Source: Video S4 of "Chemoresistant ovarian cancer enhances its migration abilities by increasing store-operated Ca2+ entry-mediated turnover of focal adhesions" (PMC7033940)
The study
The authors compare the human ovarian carcinoma line IGROV1 with sublines selected for resistance to cisplatin (CP) or SR-T100 (SRT), and test what store-operated calcium entry (SOCE) does in focal adhesion dynamics and cell migration.

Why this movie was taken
It shows IGROV1-CP cells with no inhibitor mentioned in the caption, apparently as the comparison for the next movie, in which such cells are pretreated with the SOCE inhibitor YM-58483. The caption says the cells express EGFP-tagged vinculin, a focal adhesion protein (grey, brighter where there is more signal); the related figure legend says EGFP-paxillin, so the tag is not fully certain. Single panel, total internal reflection fluorescence (TIRF) microscopy, which images only the region near the membrane (about 200 nm). One frame every 30 s for about 1 h; printed clock in min:s. Scale bar 20 µm.

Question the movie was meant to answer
How do the labelled focal adhesions behave over one hour in cisplatin-resistant cells, as a reference for cells given a SOCE inhibitor?

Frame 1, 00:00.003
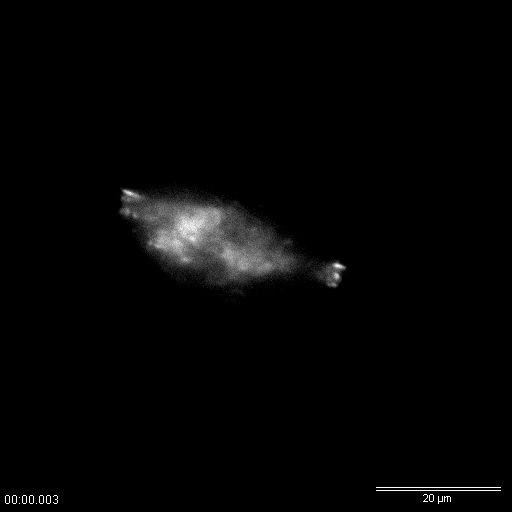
A single IGROV1-CP carcinoma cell grips the substrate mainly at its two ends, a bipolar arrangement that probably holds its body under tension. Focal adhesions link integrins bound to the matrix with contractile actin bundles. Vinculin strengthens that link by binding talin and actin under load, while paxillin, the other candidate for the tag, is a signalling scaffold recruited early. To migrate, a cell must build adhesions at its front and dismantle them at its rear. In SOCE, emptying of the ER calcium store makes STIM1 open ORAI channels in the plasma membrane. In other cells, the calcium that enters can promote adhesion turnover through calpain, FAK/Pyk2 and myosin contraction. This movie shows no calcium; it gives the uninhibited adhesion behaviour against which SOCE block can be judged.

At the start, the cell is a spindle nearly 40 µm long, with a small cluster of compact or streak-like adhesions at each tip, the longest about 3 µm. The body between them carries mostly diffuse, patchy signal, probably unassembled cytosolic protein where the ventral membrane lies close to the glass, with few distinct adhesions. Neither tip can yet be called front or rear: one frame shows where the cell is anchored, but not which anchors are growing or being released.

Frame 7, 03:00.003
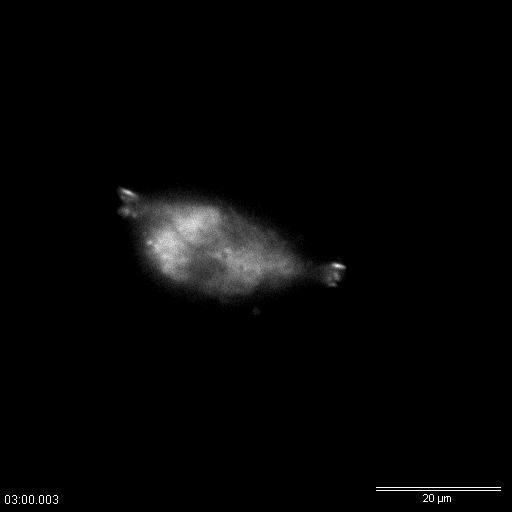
The cell keeps both anchors while its unanchored underside spreads between them. The adhesion clusters at the two tips persist for three minutes with almost no displacement, so neither end is being released yet. They are not static, though. At the tip beside the narrow neck, the outer streak stays bright while the compact adhesion next to it falls from about 80% to 50% of the streak's brightness, so some tagged protein has probably left it. At the opposite tip, the outer streak loses its inner end within two minutes, shortening from nearly 3 µm to about 2 µm with its outer end fixed. Local turnover would explain both, though a slight change in height could also dim them.

The body's diffuse signal spreads by roughly 2–3 µm along the lower flank and becomes smoother. Cortical relaxation or cytoplasmic flow probably brings more of the underside close to the glass. No new adhesions clearly form beneath it, so this is not evidence of spreading by new attachment. Front and rear remain undecided.

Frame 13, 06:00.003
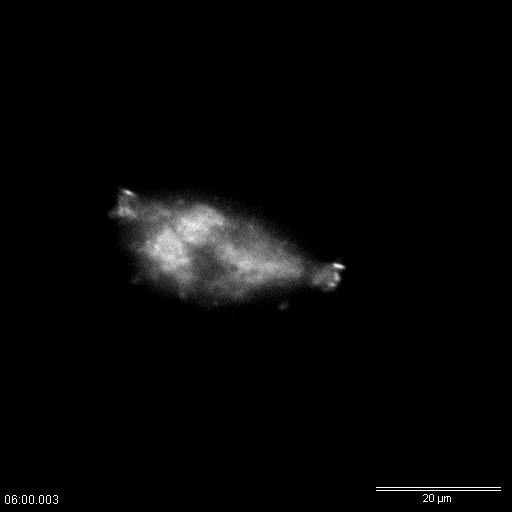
The cell keeps both end anchors while its edge begins to probe new ground, mostly without lasting attachment. Along the lower flank, a short projection about 3 µm long reaches the TIRF zone at 04:00 and is gone 30 s later. It was probably a bleb or ruffle that touched down without stabilising integrin contacts, since no adhesion remains; other faint spots along the edge also come and go.

By 05:30–06:00, the tip opposite the narrow neck extends about 1–2 µm beyond its inner adhesions, and diffuse protein fills the neck-side tip behind its outer streak. Local actin-driven protrusion probably brings more membrane close to the glass at both ends, although a change in cell height could add to this. The outer streaks stay in place, and the compact neck-side adhesions are distinct again, so their earlier dimming was not sustained disassembly. Activity at both ends still leaves the cell without a clear front.

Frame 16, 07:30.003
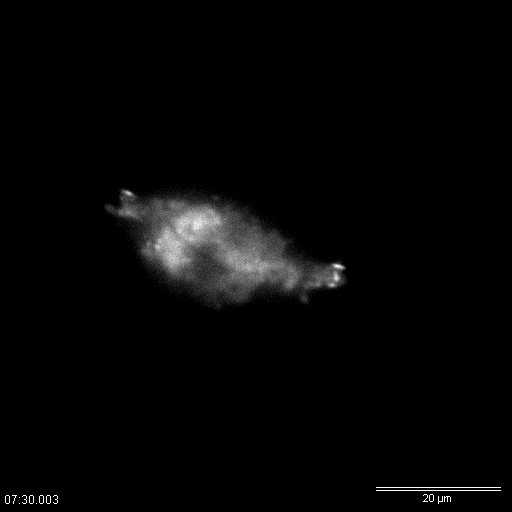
The cell is reinforcing one anchor while drawing in, or lifting, unattached edge elsewhere. At the neck-side tip, the compact adhesions beside the outer streak brighten from 06:30 onward and stay bright, while the streak keeps its place. Tagged protein is probably accumulating there, as happens in other cells when adhesions mature under actomyosin tension, although closer membrane contact could contribute. This also weakens the idea that their earlier dimming began a release.

At the opposite tip, the outer streak holds while a slender inner prong reaches slightly outward, by less than 1 µm. The adjoining lower flank loses its faint projections by 07:30, leaving a smoother edge, probably because the cortex retracts or rises out of the TIRF zone. Brief contacts along the rest of that flank still vanish within a frame, but one beside the neck lasts from 07:00 to 07:30. It is too faint and recent to call a new adhesion. With both ends still anchored, the cell has not committed to a direction.

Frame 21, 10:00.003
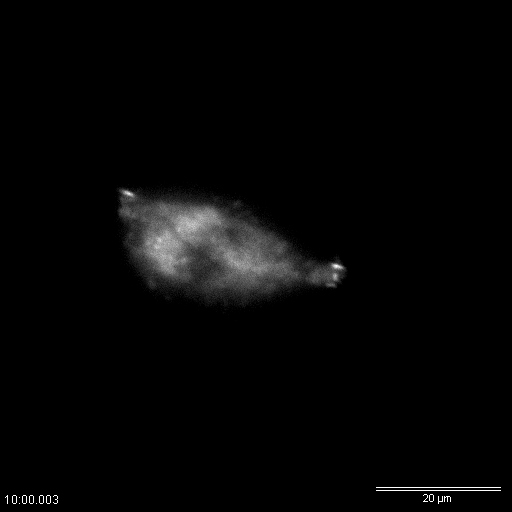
The cell tests new contact beside its anchors, but keeps only the established ones. The contact next to the neck is still there at 08:00 and gone by 08:30, as the neck's lower edge draws in, so it was a transient touch rather than a new adhesion. At the opposite tip, the inner prong withdraws at 08:00, reaches out again at 08:30 and is lost by 10:00. This cycling fits actin-driven protrusion that fails to build lasting integrin contacts. The outer streaks at both tips barely move.

From 09:30, the flank below the prong's tip brings diffuse protein about 2 µm farther out, filling the notch between tip and body. Spreading or settling of the cortex probably causes this, since no distinct adhesions form there. The compact neck-side adhesions dim again relative to their streak, so their earlier brightening may have been a fluctuation rather than steady reinforcement. The body's signal also weakens relative to both streaks, probably because its underside lifts slightly. Each frame is displayed relative to its own brightest point, so an overall loss such as bleaching cannot be read here. Neither end has been released.

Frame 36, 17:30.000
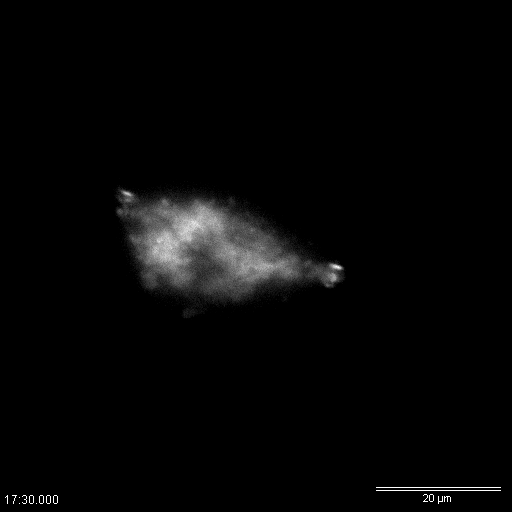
The cell remodels adhesions within its two anchors and increases its edge probing, without moving either anchor. At the tip opposite the neck, the outer streak holds while a compact spot sits at the inner prong site from about 12:30 through 17:30. By 17:30 a second short streak also lies beside the outer one. The spot outlasts the earlier probes, so it is probably a small new adhesion; the streak is too recent to call. At the neck tip, the compact adhesions shift inward by less than 1 µm and regroup behind a steady streak, which fits local exchange or pulling.

The flank below the opposite tip loses its earlier spread and becomes straighter, as cortex under tension does between fixed points. From 14:00, small contacts dot the edges: one on the lower flank at 15:00 is gone by 16:00, and another touches down about 2–3 µm outside it at 17:30. These are probably filopodia or ruffles that mostly fail to anchor. The body regains signal relative to the outer streaks, most clearly the one opposite the neck, which fits its underside settling back toward the glass or those streaks losing some protein.

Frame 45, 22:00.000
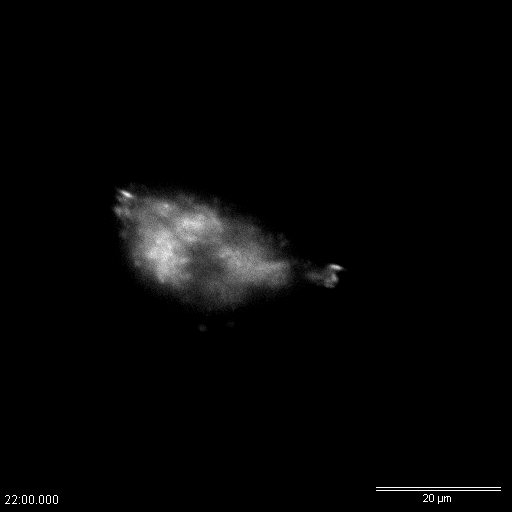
The cell keeps both anchors under probable tension, but the balance of tagged protein shifts between them. From 17:30 to 22:00 the outer streak opposite the neck brightens relative to the body while the neck-side streak and its compact adhesions dim, so the neck tip no longer holds the brighter streak. Both streaks stay in place, so this probably reflects exchange under changing load or height rather than release. At the opposite tip, the compact spot at the prong site persists, strengthening the case for a small new adhesion, but the second streak is no longer clearly separate.

The lower flank probes without gaining a lasting hold. The contact of 17:30 is followed by a touch 2–3 µm farther out at 18:30–19:00, gone by 19:30. Smaller spots then appear closer to the body and fade by 21:00, and two faint ones lie about 3 µm outside it at 22:00. Such turnover fits filopodia or ruffles whose integrin contacts fail to mature.

At the neck, diffuse protein still links body and tip at 21:00 but has nearly gone by 22:00. The neck has probably lifted or narrowed as the cortex contracts. There is still no net migration.

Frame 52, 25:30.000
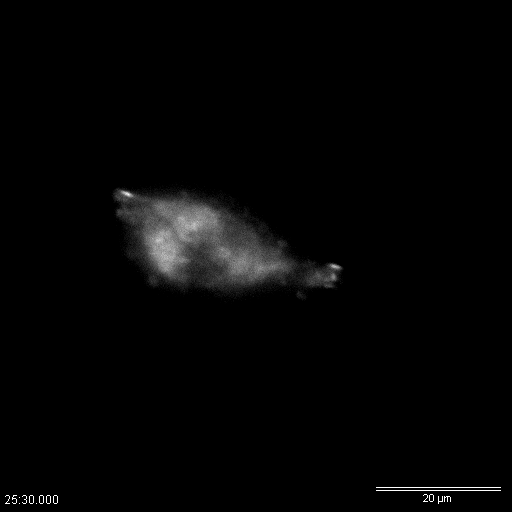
The cell draws its lower flank in, or lifts it, between two anchors that still hold. The flank's margin moves inward by roughly 2–3 µm, mostly after 24:00, leaving a straighter edge between the tips while both outer streaks stay in place. Actomyosin tension in the cortex probably drives this, although a rise out of the TIRF zone would look similar.

Diffuse protein partly links the neck to the body at 24:00, thins again at 24:30–25:00 and returns by 25:30, spreading behind the neck-side adhesions. This flicker supports lifting or thinning of the neck rather than a break. Probing continues: the two spots off the flank are gone by 22:30, and another appears only at 23:00. At 24:30 a short projection touches down below the neck, then shrinks to a faint spot by 25:30, so it has not yet shown a lasting hold.

At the opposite tip, the compact spot at the prong site becomes dimmer and more diffuse, so its maturation is now less certain. There is still no net migration.

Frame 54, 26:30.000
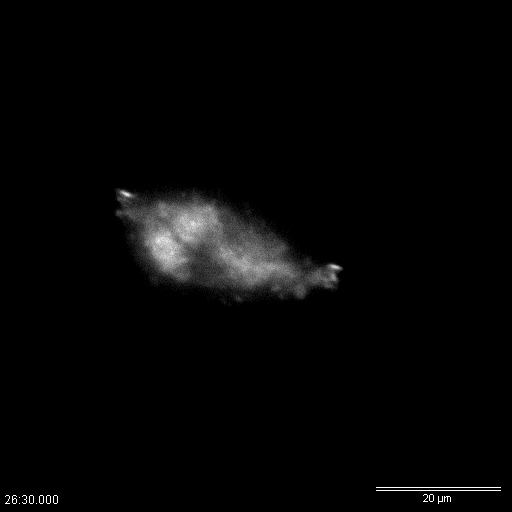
The cell brings its lower flank back into close contact beside the neck, around a probe that has lasted longer than most. The spot below the neck remains at 26:00. By 26:30 it is brighter and diffuse protein joins it to the body, with new faint spots beside it and farther along the flank. Most of this happens in the last 30 s, which fits a ruffle or small lamella settling or protruding around the earlier touchdown. After two minutes the spot is still round and diffuse rather than streak-like, so it may be a nascent adhesion or only membrane close to the glass.

The neck also fills more continuously, again as expected if it rises and settles rather than breaks. Toward the opposite tip, a faint spot on the lower flank fades by 26:30, so the gain in contact is local to the neck side. Both outer streaks hold, and the compact spot at the prong site is distinct again, so its recent blurring was not clear disassembly. One local advance does not yet set a direction.

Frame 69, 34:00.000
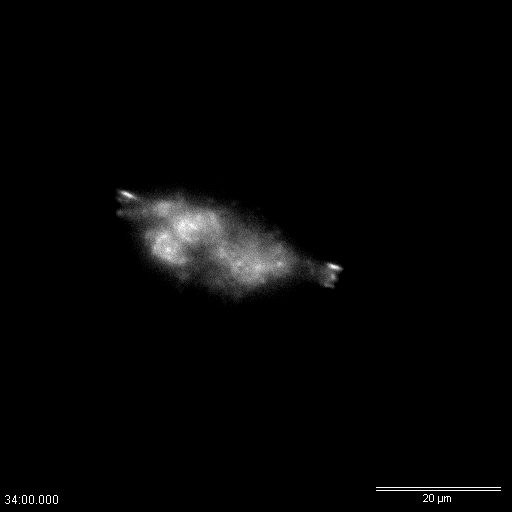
The cell abandons its advance beside the neck and keeps its two established anchors. The probe below the neck and most diffuse protein around it are gone by 27:00, only 30 s after the advance peaked. That touchdown was therefore a passing membrane contact or a nascent adhesion that failed to mature, not a lasting hold. The neck nearly disappears from the TIRF zone at 30:00, then partly refills by 33:00, again probably thinning or lifting and then settling.

Probing moves to the middle of the lower flank, where a faint contact touches down at 28:30–29:30. The adjoining margin then bulges outward by about 2 µm, with a short projection at 31:30 and small spots at 32:00–33:00, but no distinct edge contact remains at 34:00. Both outer streaks stay in place, and the one opposite the neck lengthens slightly at its inner end without a clear gain in brightness over the body. Beneath the neck-side body, a punctum emerges from the diffuse signal at about 33:00 and holds its site through 34:00, with weaker ones beside it. It could be a nascent adhesion, but is still too new to call.

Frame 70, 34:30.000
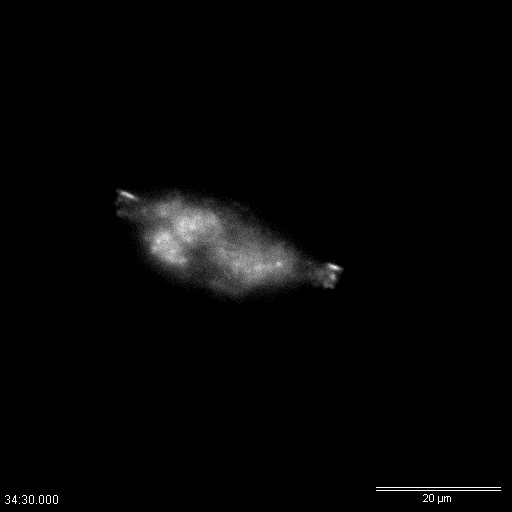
The cell holds both anchors and changes little in these 30 s, mainly in how its underside meets the substrate. Of the small puncta beneath the neck-side body, the one nearest the neck, in place since about 33:00, stays at its site and stands out more clearly, while the others soften into the diffuse signal. A fixed spot could be a nascent adhesion gathering tagged protein, but a docked vesicle or a small patch of membrane pressed close to the glass would look similar, and 90 s of persistence cannot separate these.

The diffuse protein around it becomes more even, and the lower flank loses a faint bulge on the side toward the opposite tip, probably through slight cortical settling or lifting. At that tip, the outer streak keeps its position but looks slightly thinner and dimmer than the rest of the cell, a small fluctuation in protein or height. The compact neck-side adhesions remain behind their streak, and neither end is being released.

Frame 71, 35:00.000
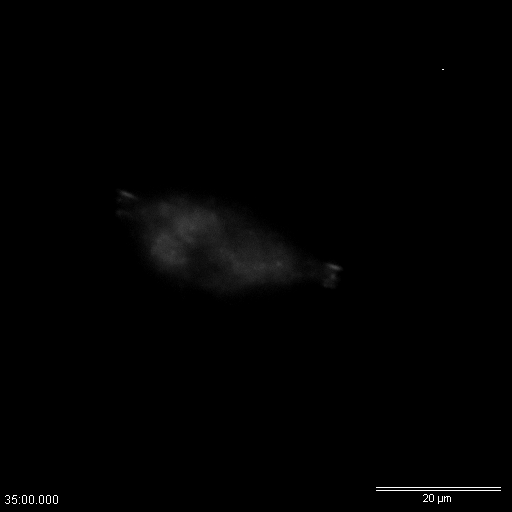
The cell keeps its shape and both anchors; the sudden loss of signal is not a biological event. Each frame is displayed relative to its brightest point, normally inside the cell, and here a single stray bright spot far outside the cell takes that role. Adhesions, diffuse body protein and neck are therefore all shown at about 28% of their previous level, in the same proportions and at the same sites. Nothing suggests that adhesions disassembled or that the cell lifted.

Allowing for that scaling, the outer streaks and the compact neck-side adhesions are unchanged. The punctum beneath the neck-side body is still at its site, now for about two minutes, and stands out as clearly as before. That persistence favours a fixed contact over a freely moving vesicle, but does not establish a nascent adhesion. The lower flank's margin is smooth, with no projection or edge contact. There is still no net migration.

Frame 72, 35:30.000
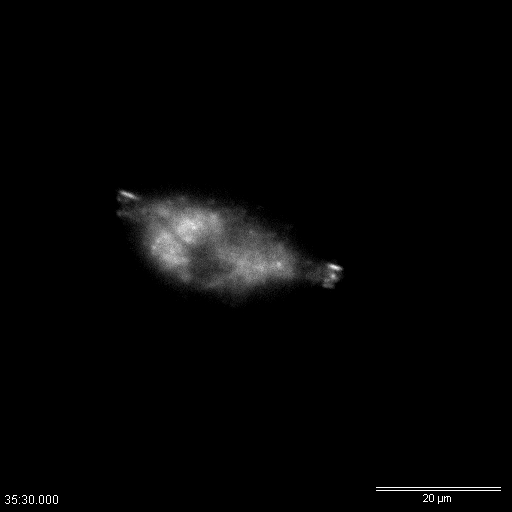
The cell still holds both anchors, and its adhesions are as they were before the dim frame. Streaks, compact neck-side adhesions and diffuse body protein return together at the same sites because the stray bright spot that had set the display range is gone. The rebound is therefore not evidence of protein recruitment.

The punctum beneath the neck-side body is still in place after about two and a half minutes, which further favours a fixed contact over a moving vesicle. It remains round, without the elongation expected of an adhesion maturing under tension, so it could still be a local membrane contact.

Midway along the lower flank, a faint blunt bulge now reaches about 1–2 µm beyond the margin seen at 35:00. It was absent then even when the dimming is allowed for, so cortex has protruded or settled there within 30 s. It carries no distinct adhesion, and there is still no net migration.

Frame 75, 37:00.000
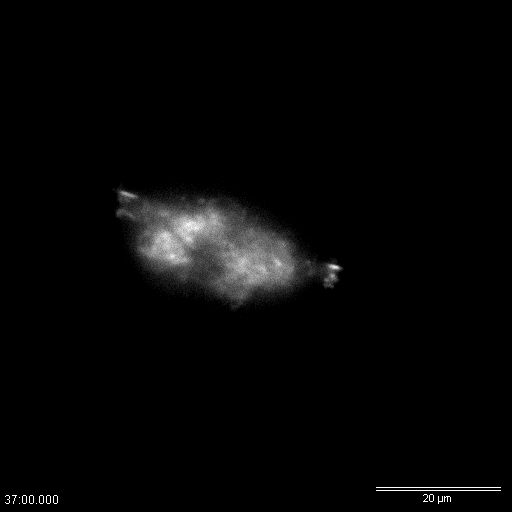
The cell presses one site midway along its lower flank against the substrate while both anchors hold. The bulge seen there at 35:30 leaves a faint spot just outside the margin at 36:00 and 36:30. By 37:00 a short projection with diffuse protein joins this site to the body. Local protrusion, or cortex settling around an early contact, probably explains this. Without a distinct bright streak, it is not yet an established adhesion.

The body's flank toward the opposite tip also spreads outward by about 1–2 µm, while the part of the neck next to its tip thins and the adjoining body edge becomes blunter, probably as cortex and cytoplasm redistribute or change height. At the opposite tip, the outer streak stretches inward to nearly 3 µm but dims relative to both the body and the neck-side streak, so it is not being reinforced overall. The inner prong sharpens into a short curved streak by 37:00, possibly from renewed protein assembly at that site.

The punctum beneath the neck-side body has stayed fixed for about four minutes but remains round, favouring a stable contact without showing maturation.

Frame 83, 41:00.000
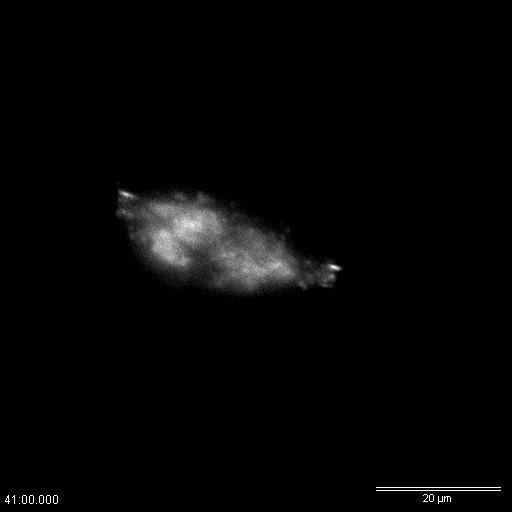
The cell briefly weakens the anchor opposite the neck, then restores it, while it gives up its probes along the lower flank. The outer streak there shortens from nearly 3 µm to about 1.6 µm by 39:00 and dims to the level of the body by 38:30, while the neck-side streak holds. By 41:00 it is bright again at the same outer site. Partial loss and renewed assembly of tagged protein would fit, although local lifting and settling could contribute.

By 37:30 the mid-flank projection leaves an isolated spot that drifts slightly outward, fades by 39:30 and is then lost. A second spot, nearer the opposite tip, appears at 37:30 and follows a similar course. Lifetimes of a few minutes fit filopodial or ruffle contacts that never mature. By 41:00 the flank is about 1–2 µm farther in, probably through cortical tension or lifting.

The neck refills from 40:00 and gains small spots along its lower edge by 41:00; faint touches also appear on the upper flank. The punctum beneath the neck-side body grows to be among the brightest points in the cell at 39:30, then loses about a third of its contrast by 41:00, still round, so its contact is probably weakening rather than maturing.

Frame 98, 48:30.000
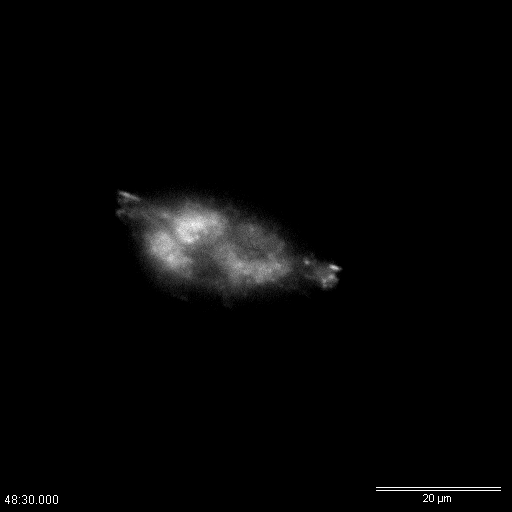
The cell enlarges one anchor and gains a lasting contact in the neck, while neither end is released. At the tip opposite the neck, the outer streak extends inward by about 1.5 µm, reaching roughly 3.5 µm at 46:30–47:00 with its outer end fixed. Growth along the cell's long axis fits assembly under actomyosin tension. Its brightness relative to the body falls by 44:30, recovers at 46:00–47:30 and falls again by 48:30, so lengthening does not mean steady protein gain.

On the neck's upper edge, a faint spot condenses into a compact one between 41:00 and 43:30, roughly doubling in contrast, and holds its site through 48:30 even as the surrounding diffuse protein thins and the lower-edge spots disappear. More than six minutes in place makes a small new adhesion likely, though it is still round.

Midway along the lower flank, a short projection persists from about 42:30 to 45:00, is gone by 46:00–47:00, and returns near the same site by 48:30. The cortex probably probes there repeatedly without a stable hold. Darker areas deepen in the body, probably as the ventral membrane lifts or organelles displace cytosol. There is still no net migration.

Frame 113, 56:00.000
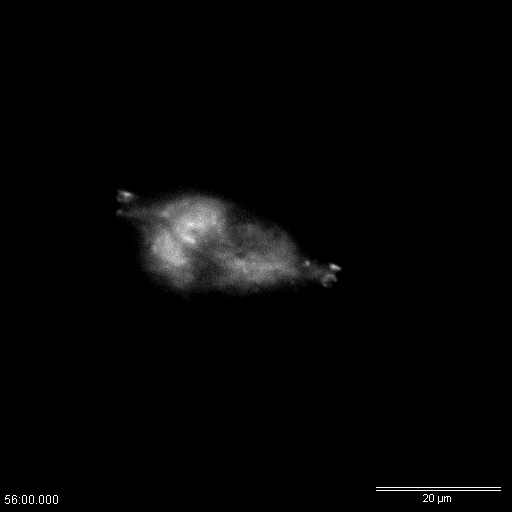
The cell keeps both anchors while trimming the one it had enlarged and consolidating its contact in the neck. At the tip opposite the neck, the outer streak loses its inward extension within about a minute, shortening from nearly 3 µm at 49:00 to about 2 µm at 50:00, and stays short. It dims further at 53:00–54:30, then regains brightness as a compact patch at the same outer site by 56:00, so the earlier growth was reversible. Partial disassembly under changing load is likely, but the membrane behind it leaves the TIRF zone by 56:00 except for a thin strand from the inner prong, so lifting could contribute.

The neck's upper spot stays put through 56:00, now about 14 minutes after it became distinct, and keeps or gains contrast even as diffuse protein around it thins at 53:00–55:00. This strengthens the case for a small adhesion, though it has not elongated. Beside it, the compact neck-tip adhesions dim into a curved group while their streak holds.

The mid-flank probe broadens into a blunt bulge at 50:00–52:00, then shrinks to a faint trace and is lost by 56:00, another protrusion that fails to anchor. There is still no net migration.

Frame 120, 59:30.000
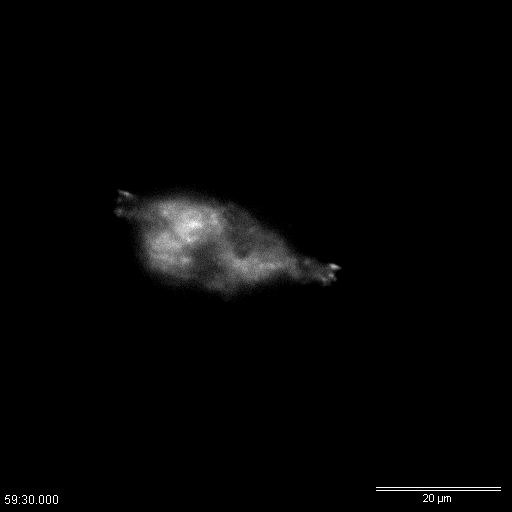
The cell ends the hour still held at both tips, while it remodels the smaller contacts within those anchors. At the tip opposite the neck, the compact patch brightens into a sharper streak at 58:00, then dims by more than a third within a minute and is a short, weak streak at the same outer site by 59:30, while small spots gather at the inner prong. Diffuse protein again links this tip to the body by 59:30, so lifting probably explains part of the earlier loss there. The neck thins at 58:30 and refills, and its upper spot loses about half its contrast at the same site. Its surroundings are no brighter than at 56:00, so this likely small adhesion is probably losing protein. The curved neck-tip group resolves into separate spots beside its steady streak.

Mid-flank probing resumes with a bulge at 56:30, which fades by 58:30 and returns as a point at 59:30, while the neck-side upper flank draws in or lifts. In this uninhibited cell, long-lived end anchors thus coexist with short-lived edge contacts, without net migration. One cell cannot show how much of this turnover depends on SOCE.

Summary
Focal adhesions connect matrix-bound integrins to contractile actin, and a cell migrates only if it builds them at one end and releases them at the other. This IGROV1-CP cell keeps both ends anchored from 00:00 to 59:30. The outer streak at each tip persists for the hour, and the two stay about 35–36 µm apart. Both tips shift by about 0.5–1 µm in the same direction, so stage drift could explain that shift.

Within the anchors, smaller adhesions regroup, dim and reappear. The streak opposite the neck changes repeatedly about a fixed outer end: it trims by 02:00, lengthens by 37:00, shortens and dims by 38:30–39:00, reaches about 3.5 µm at 46:30–47:00, shortens within a minute at 49:00–50:00, and is thin and dim at 59:30. A punctum under the neck-side body holds one site from about 33:00 to at least 41:00, and a compact neck spot lasts from about 42:00 through 56:00, then fades. The lower flank probes repeatedly, but its contacts vanish within about 30 s to a few minutes, and diffuse protein shifts as the underside probably rises and settles. The dimming at 35:00 is a display effect of one stray bright spot, not a cell response.

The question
Partly answered. In this uninhibited cell, labelled adhesions show two behaviours. The tip streaks stay anchored for an hour while changing in length and brightness (00:00, 38:30, 47:00, 59:30). Smaller contacts come and go: the mid-flank projection at 37:00 never becomes a lasting streak, whereas the neck spot (42:00–56:00) is the most persistent late contact. No complete cycle of assembly, maturation and release of a large adhesion is seen, and the cell does not migrate.

The movie gives a qualitative reference only: one cell, no calcium signal, an uncertain tag, height-sensitive brightness, and frames each displayed relative to their own brightest point, so only ratios within a frame carry meaning and bleaching cannot be judged. In the companion movies, another IGROV1-CP cell (Video S2) is spread, with many edge adhesions that change over about ten minutes, so this bipolar cell need not be typical. The inhibitor-treated cell (Video S5) also keeps adhesions at its corners for an hour, so lasting end anchors alone do not reveal a SOCE effect.

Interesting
1. Both durable streaks lie on the upper side of their tips, while most probing occurs on the lower flank. A contractile actin cable might join the streaks and restrain that side, and changing load on it could make the streak opposite the neck lengthen and shorten. The asymmetry and length changes are fairly clear; the cable is a guess. Imaging F-actin and myosin, then cutting any cable by laser, would test it.

2. Protrusion returns near mid-flank (31:00–33:30, 35:30–37:00, 42:30–45:00, 48:30–52:00, 56:30–59:30). This could be a local actin-assembly site whose contacts lack enough integrin engagement to mature. Recurrence is moderately sure, the cause unknown. Imaging actin with a membrane marker, and raising ligand density, would test it.

3. The neck empties and refills while the tip beyond it holds, and its compact spot survives thinning at 53:00–55:00. The neck may flex vertically, with that spot a small, low-tension adhesion. Flexing is fairly likely, the tension state speculative. Combining a membrane marker and height-sensitive imaging with a vinculin tension sensor would separate height from adhesion changes.

